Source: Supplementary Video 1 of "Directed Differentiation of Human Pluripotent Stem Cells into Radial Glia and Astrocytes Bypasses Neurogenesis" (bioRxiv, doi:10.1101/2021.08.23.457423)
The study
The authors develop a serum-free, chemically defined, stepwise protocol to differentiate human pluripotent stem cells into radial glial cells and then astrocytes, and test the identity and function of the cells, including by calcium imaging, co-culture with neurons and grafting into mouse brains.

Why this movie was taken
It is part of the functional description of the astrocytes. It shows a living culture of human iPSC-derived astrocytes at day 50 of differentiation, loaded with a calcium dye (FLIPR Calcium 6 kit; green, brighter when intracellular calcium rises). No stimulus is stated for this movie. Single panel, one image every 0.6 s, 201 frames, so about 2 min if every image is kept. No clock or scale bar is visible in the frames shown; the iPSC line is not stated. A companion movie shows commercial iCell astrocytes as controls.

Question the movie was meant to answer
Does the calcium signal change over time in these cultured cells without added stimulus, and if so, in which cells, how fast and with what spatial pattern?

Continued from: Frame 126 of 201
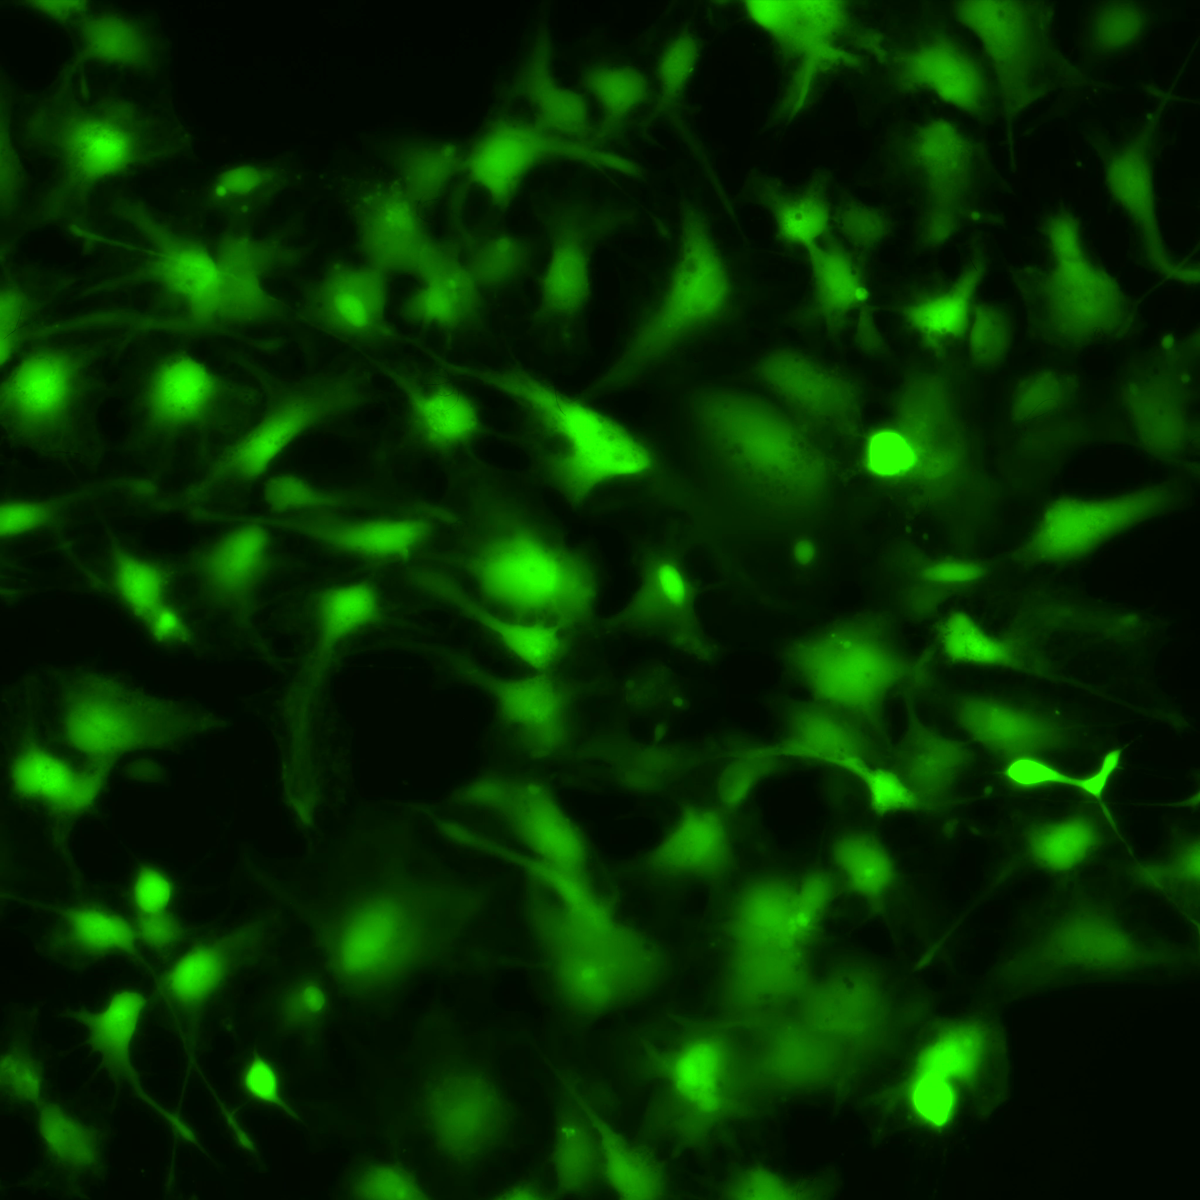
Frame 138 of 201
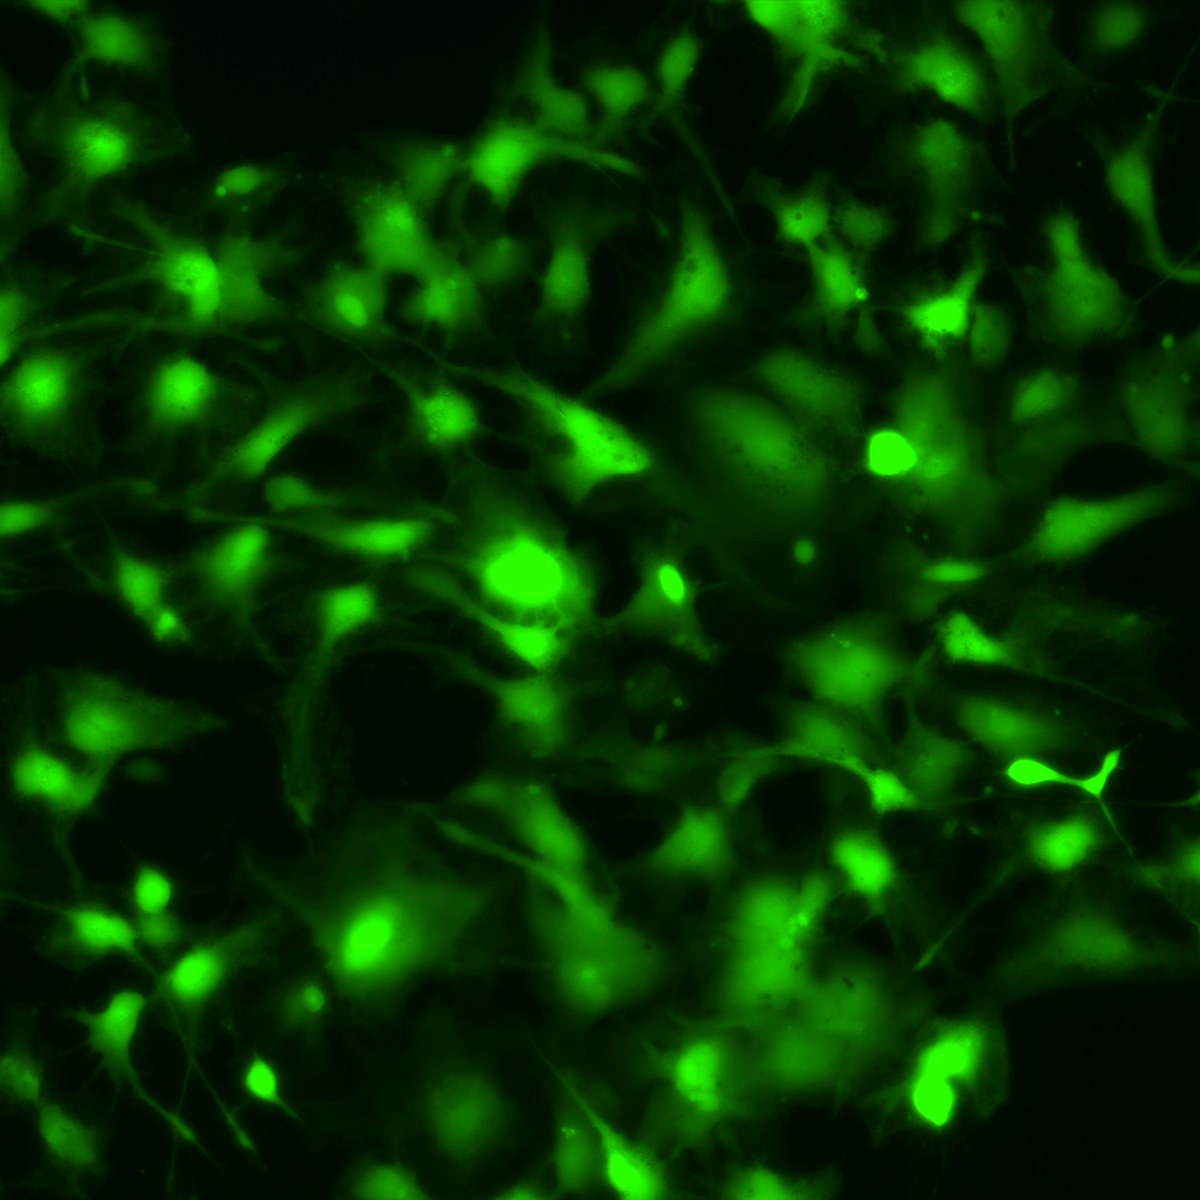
Calcium release keeps recruiting new astrocytes between 75 and 82 s. The large astrocyte below the triangular cell, already climbing before this interval, saturates at its centre by about 77 s, and its thinner periphery follows by about 80 s. The slow-then-steep climb fits calcium feeding back on IP3 receptors to amplify ER release. The centre may lead only because the cell is thickest there, and saturation hides the true peak.

The broad astrocyte at the lower left rises steeply around 78–80 s, but cells between them stay nearly steady, so no visible wave connects the two. The small cell touching the lower edge of the large one brightens almost in step with it; coupling is possible, but light from its neighbour could contribute.

The upper-left astrocyte that rose by 67 s now begins to dim but keeps most of its rise, while the star-shaped cell below it reaches a plateau. Clearance is therefore slower than the rise and timed cell by cell. Near the lower-right cluster, a compact cell rises first and the cluster's upper cell follows a few seconds later. A flat cell beside the persistently bright rounded cell also joins, so initiation continues at several sites.

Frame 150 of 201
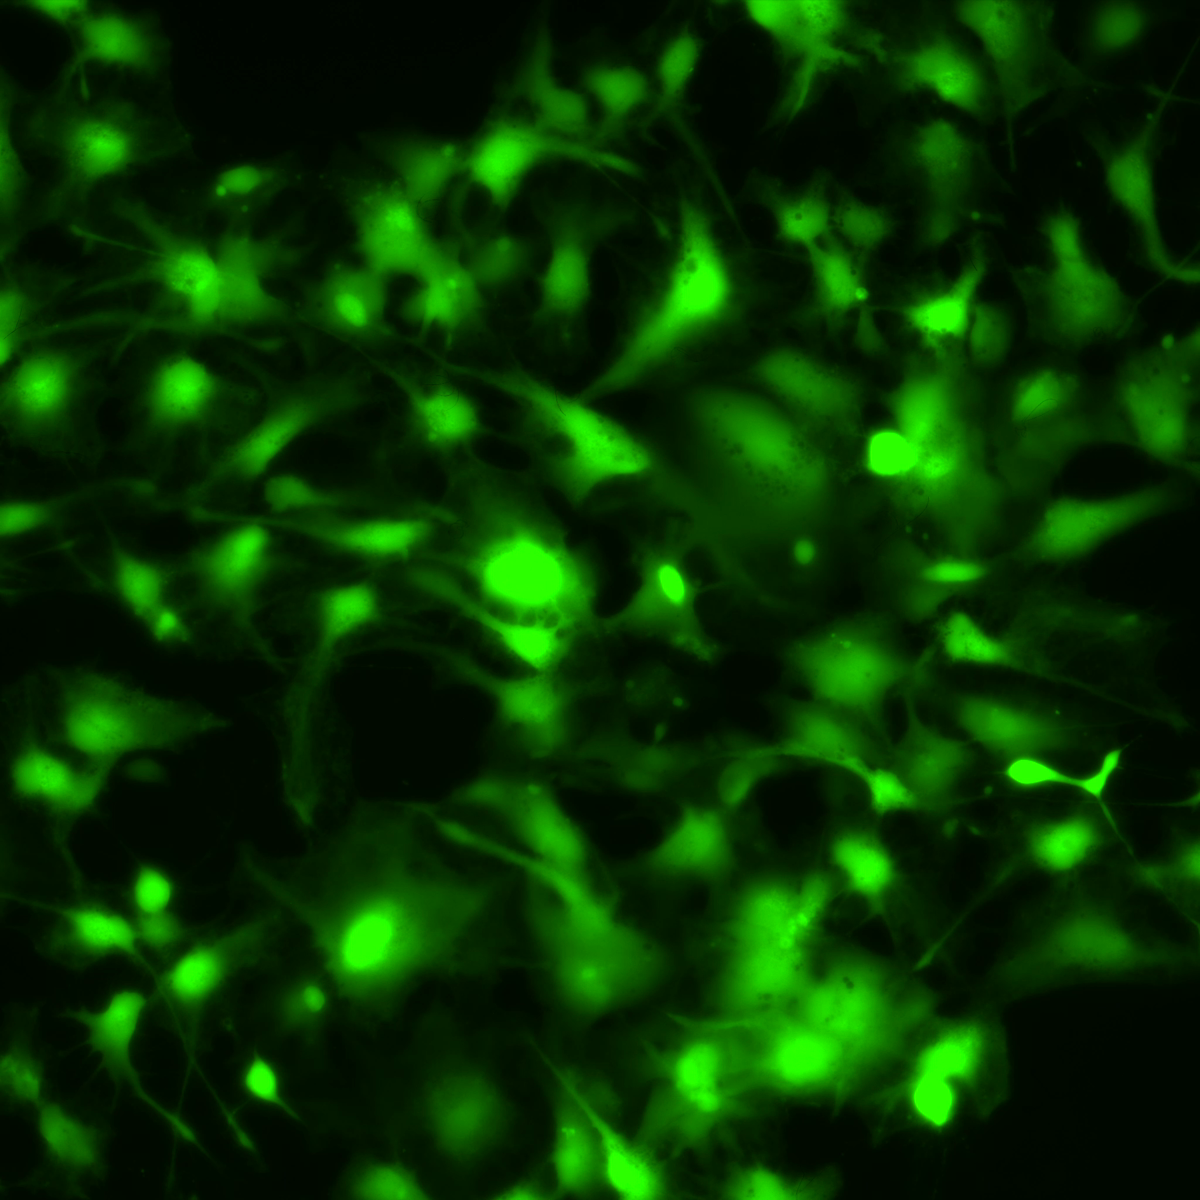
Calcium release continues to recruit astrocytes between 82 and 89 s, now strongly in the overlapping broad cells at the lower right. The cluster's upper cell was already rising; its two lower cells climb steeply together, reaching half their rise near 86 s, about 6 s after it. Thin, overlapping processes at their left margin become visible as the signal grows, so calcium rises in the periphery as well as the soma. This order within touching cells makes spread through IP3, calcium or ATP plausible, but close overlap and the lack of a visible front leave it unproven.

The large wedge-shaped astrocyte above the broad central cell climbs at nearly the same time, far from that cluster. No visible front links the two, favouring separate initiation, although a shared diffusible signal remains possible. The flat cell beside the persistently bright rounded cell and another near the right edge also brighten.

The broad central cell, earlier steady, now rises modestly, some 15–20 s after its triangular neighbour, too late for simple rapid coupling. The star-shaped upper-left cell only just eases from its plateau, while the large astrocyte below the triangular one stays saturated.

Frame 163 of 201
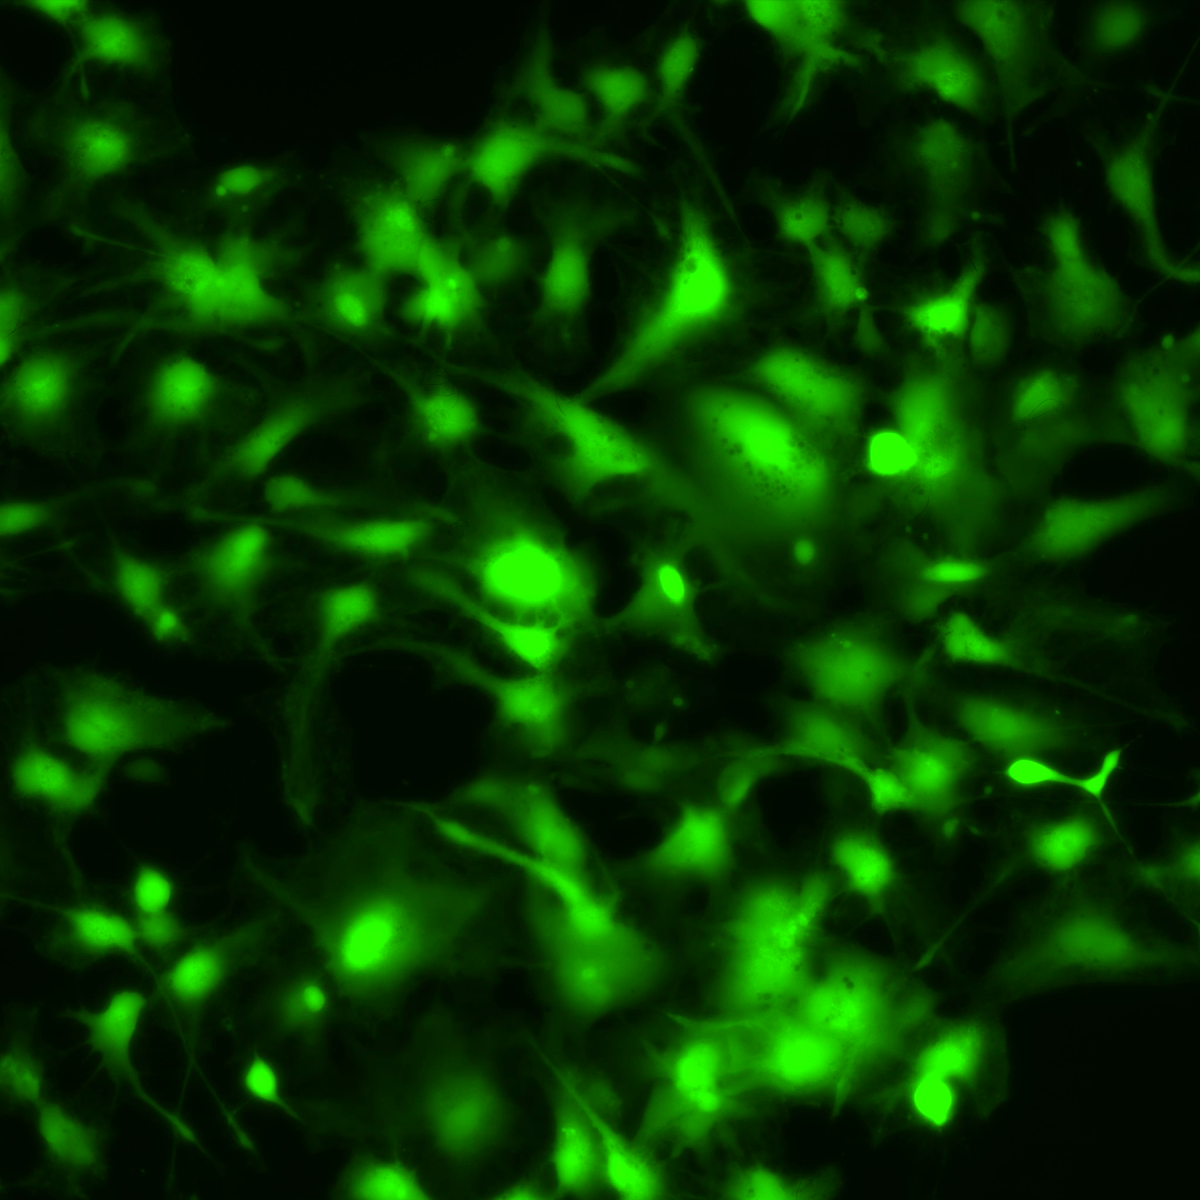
The broad central astrocyte now turns its modest rise into a full calcium elevation. It climbs slowly from 89 s and then fast, passing half its rise near 93 s, until the soma and surrounding sheet are bright at 97 s. Its earlier rise was probably the foot of this event, with IP3-receptor release growing until calcium feedback amplified it. Small dark spots that persist inside it are probably vesicles or vacuoles excluding dye.

The oval cell along its upper edge follows within about 1–2 s. Gap-junction or ATP coupling is plausible there, but a shared trigger or scattered light could contribute. The triangular neighbour slowly fades but keeps about two thirds of its rise, so contacting cells occupy opposite phases.

Elsewhere, the cell touching the right side of the star-shaped upper-left astrocyte rises, while the star-shaped cell itself holds nearly level. One cell recruiting the other about 16 s later is possible but unproven. A cell left of the persistently bright branched one and a long process in the lower centre also brighten. The lower-right cluster reaches its peak with no front leaving it, so activity continues at several separate sites, with local coupling possible.

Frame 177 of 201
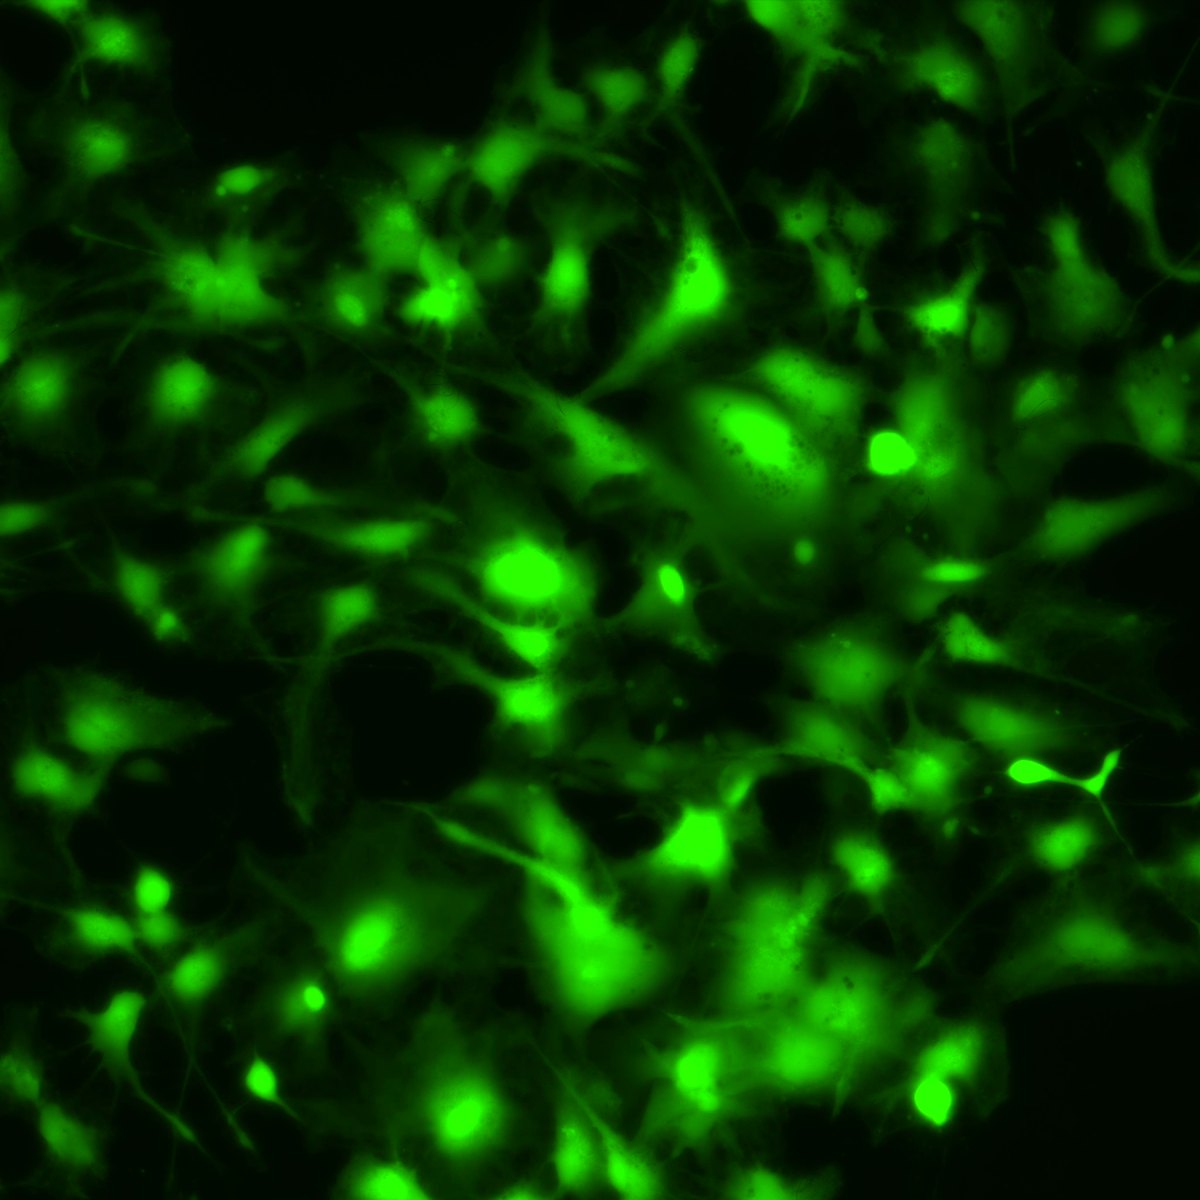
Calcium release shifts to a group of lower-central astrocytes between 97 and 106 s, while earlier responders begin clearing. The compact, angular astrocyte above the lower-right cluster, just starting at 97 s, fills its soma by about 100 s. The thin curved structure at its upper right brightens 1–2 s behind. The broad astrocyte to its lower left passes half its rise near 102 s and is still climbing, about 6–7 s after the long process lying across it brightened. These sequences could reflect IP3 passing through gap junctions or released ATP. However, the flat round astrocyte near the bottom and the cell two below the large saturated one rise at almost the same time with no visible front, so separate initiation or a shared diffusible signal fits too.

The lower-right cluster now fades from its peak near 93 s, and the outer sheet of the broad lower-left astrocyte also dims while its centre stays saturated, so clearance is overtaking release there. The broad central cell stays high. The culture therefore holds rising, sustained and recovering cells together, rather than one synchronous network event.

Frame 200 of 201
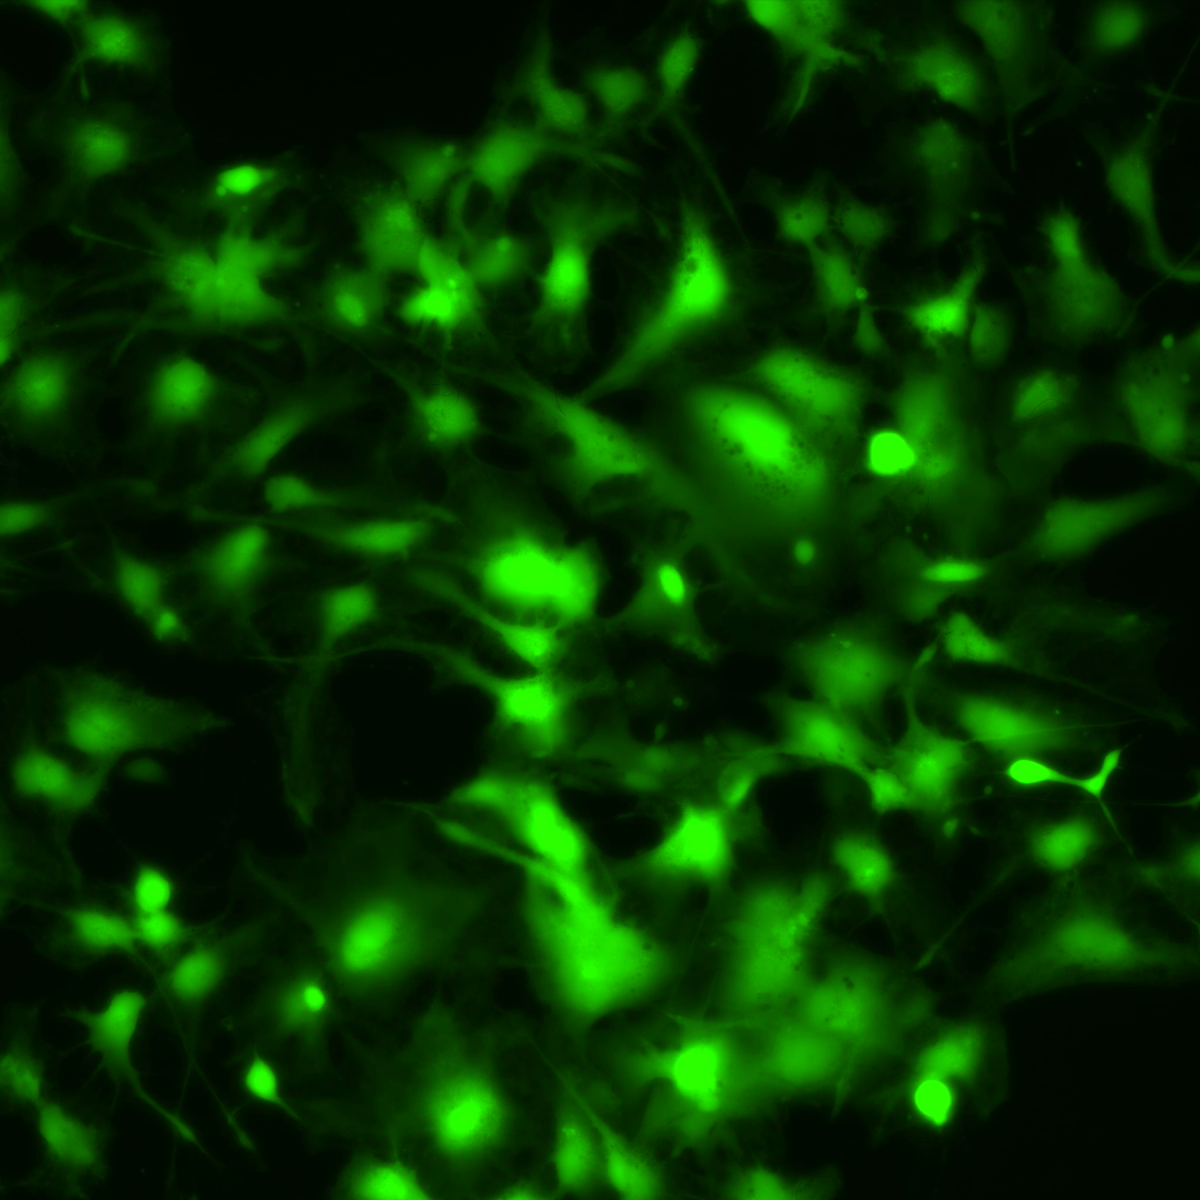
Calcium release keeps recruiting new astrocytes to the end of the recording. The broad lower-central astrocyte peaks near 110 s and barely declines, and the elongated cell against its upper edge, after a slow creep, climbs steeply from about 110–113 s and is still rising at 119 s. The upper part of the thin process crossing between them dims. Local handover through IP3 or ATP is plausible, but the delay of roughly 13 s and the lack of a visible front leave it unproven. The area along the right flank of the large saturated astrocyte also brightens from about 108 s, either an overlapping neighbour or release spreading within that cell. Distant cells at the upper left and lower left, and one right of centre, rise separately.

The lower-right cluster keeps fading and the compact angular cell starts to. The broad central astrocyte has stayed high for over 20 s, whereas most cells that rose before 75 s are back below half of their rise, so a typical elevation lasts about 30–45 s.

Overall, about four in five bright cell bodies rise, each only once. The rises are unsynchronised, but near neighbours have closer onset times than chance predicts, and the flanks tend to lead the lower centre. Such regional order suggests local coupling or a shared influence on top of cell-autonomous release. The build-up after 40 s could partly reflect prolonged illumination, and two minutes is too short to establish rhythmic repeats.

